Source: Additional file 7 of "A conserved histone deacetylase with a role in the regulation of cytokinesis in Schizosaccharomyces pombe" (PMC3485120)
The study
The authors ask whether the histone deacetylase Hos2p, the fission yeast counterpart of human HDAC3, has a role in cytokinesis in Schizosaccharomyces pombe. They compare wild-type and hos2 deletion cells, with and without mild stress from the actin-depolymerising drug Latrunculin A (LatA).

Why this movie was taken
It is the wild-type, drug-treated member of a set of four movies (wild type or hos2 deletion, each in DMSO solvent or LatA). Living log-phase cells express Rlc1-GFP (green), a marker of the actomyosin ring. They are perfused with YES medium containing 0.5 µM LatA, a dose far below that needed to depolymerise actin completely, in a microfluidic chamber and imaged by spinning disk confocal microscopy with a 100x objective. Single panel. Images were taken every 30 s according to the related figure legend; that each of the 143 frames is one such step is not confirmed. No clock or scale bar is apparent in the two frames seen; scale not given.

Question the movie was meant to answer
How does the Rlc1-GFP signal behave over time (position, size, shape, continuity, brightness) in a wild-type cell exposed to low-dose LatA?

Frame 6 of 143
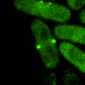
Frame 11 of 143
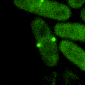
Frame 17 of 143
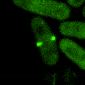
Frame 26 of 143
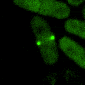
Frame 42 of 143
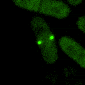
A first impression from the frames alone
Thin Rlc1 strand crosses the cell while the ring is still at full diameter. Seen: one spot stretches inward at frame 17. By frame 29 a thin, slightly beaded line of Rlc1 joins the two spots, but the spots stay as far apart as in frame 26. The line is almost gone by frame 33. The later bridges around frames 94-106 came with clearly shorter spot spacing, as expected when a section slides off the ring's widest part. A full-width bridge with unchanged spacing fits that account less well. Inference: an actomyosin bundle may have peeled from the ring and spanned the cell as a chord before being reeled in or lost. Slow actin turnover in LatA would favour this, and bundle peeling has been described in fission yeast rings with impaired actin turnover. Against it, the bridge at frames 53-57 also formed with little shortening and vanished on refocusing, and the septum of the cell above becomes clearer at frame 29, so a focus change remains a strong alternative.

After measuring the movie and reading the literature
Myosin strand briefly crosses a yeast division ring
In one drug-treated fission yeast cell, thin extensions of ring myosin appear first from one side and then the other, and in a single frame a narrow strand spans the division plane, but whether it lies inside the ring or just below the imaged section was not tested.

Fission yeast divides with a myosin-rich ring that, cut by an optical section, appears as two spots. The deciding tests, a z-stack or end-on view, an actin marker and stage-matched wild-type DMSO cells, cannot be run on these files. So whether the line at frame 29 lies inside the ring remains untested.

The line itself is real, in one cell. A left arm extends at frames 22-24 and ends as a bead; a right arm appears at 28; a thin beaded strand spans the cell in one frame, 29, and is mostly gone at 30. Excess signal (left/middle/right) is 66/32/27 at 22, 42/34/67 at 28, 45/60/68 at 29 and 13/12/40 at 30, over a hand-picked quiet baseline of 17/3/19. The ring had narrowed about 10% since frame 15, but spacing does not change as the strand vanishes, 13.8 to 14.0 px.

The same movie supplies a focus control. From 44 to 59 an even bridge builds, then collapses at 60 as spacing jumps 7.0 to 9.8 px and neighbouring cells change. The earlier events instead switch sides, and no change is detected in the surroundings at 22-24 or 28-30.

Other measurements weaken that contrast. Drift bridges at 55-57 and the undrugged hos2 deletion bridge can be equally narrow (2.9-3.4 and 2.5-2.8 px), so sharpness is not proof. A simple ring model predicts 2-4 px shortening, but the weak drift bridge at frame 49 came with only about 0.5 px; the empirical expectation for frame 29 is nearer 1 px, against about 0.2-0.3 seen. The middle signal also rises gradually over 26-29. Frame 17 coincides with an image shift.

I put a moving Rlc1 arm or bundle at about 50%, a cluster or uneven stretch of ring just below the section at 25%, a small focus shift of an uneven ring at 20%, and noise at 5%. Peeling, reeling in and any role of LatA are not shown: 0 of 3 other movies repeats the event, and only one is usable.

The source paper's Figure 2 shows this cell but not the strand, and the text read does not mention it. Arms of Rlc1 extending from fission yeast rings and a detached ring segment are reported in PMC4932180, and bundles expelled from small, curved rings in PMC5077295. At most this is a new case of a known kind; only the near-full-width chord under low LatA was not found in print, and it rests on one frame of one cell.

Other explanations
1. A bright myosin cluster or uneven stretch of ring surface moving just below the section, about 25%. For: rotating clusters are reported in S. pombe at um-per-min speeds; this explains one-sided signal and the bead at 24, and narrowness does not exclude it. Against: a full-width line that mostly vanishes between two frames. Not excluded.
2. Small focus shift of an intact, possibly uneven or tilted ring, about 20%. For: focus clearly makes the bridge at 44-59; the image changes near frames 17 (target region 6.6) and 35 (whole image 3.8); spacing barely shortens with weak drift bridges (frame 49); slow rise over 26-29. Against: side switching, and no outside change at 22-24 or 28-30. The neighbour septum is not informative (12.4 at 29, 13.0 at 25, 10.9 at 35). Not excluded.
3. Noise or compression, about 5%. Against: arms last up to 3 frames at 4-5 SD.
4. LatA as cause: cannot tell. S6 without drug also has a narrow bridge; its largest frame-to-frame changes are 19/22/20, against 47/48/32 here, but genotype and display scaling differ.

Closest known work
Nearest: PMC4932180 (opened by passages; its movies and figures not seen). Rlc1-mCherry arms extend out of S. pombe rings and rotate (Fig. 3d-f, Movie 5); a ring part is locally detached and severed (Movie 8); clusters rotate before and during constriction and stop in 10 uM LatA. Same: Rlc1 arms attached to a fission yeast ring. Differs: viewed end-on; no full-width chord in the text read; LatA 20 times higher.
PMC5077295 (opened by passages): Rlc1-containing bundles expelled from contracting S. japonicus and S. pombe rings. Differs: expulsion starts at about 2 um diameter, high curvature.
PMC5584170 (opened by passages): without actin turnover, including in LatA, S. japonicus rings form clusters; no chords in the passages read.
PMC5068959 (abstract opening only): low-dose LatA and continuous ring repair.
Left as possibly new: a full-width chord in a nearly full-width ring under low LatA, on one frame of one cell. The reader's recalled peeling in impaired-turnover rings was not found in the searches.

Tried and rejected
Cell width and neighbour-septum contrast as focus gauges: noisy, confounded by bleaching. Strand width as proof of being in focus: rejected, because drift and S6 bridges can be as narrow; faint-frame fits fail. The ring model as a strict limit: rejected, it overpredicts shortening. Absolute brightness between movies: scaling unknown. S5 and S8 as controls: wrong stage or view. Literature searches for chords or peeling under cofilin loss or low LatA: no direct match.

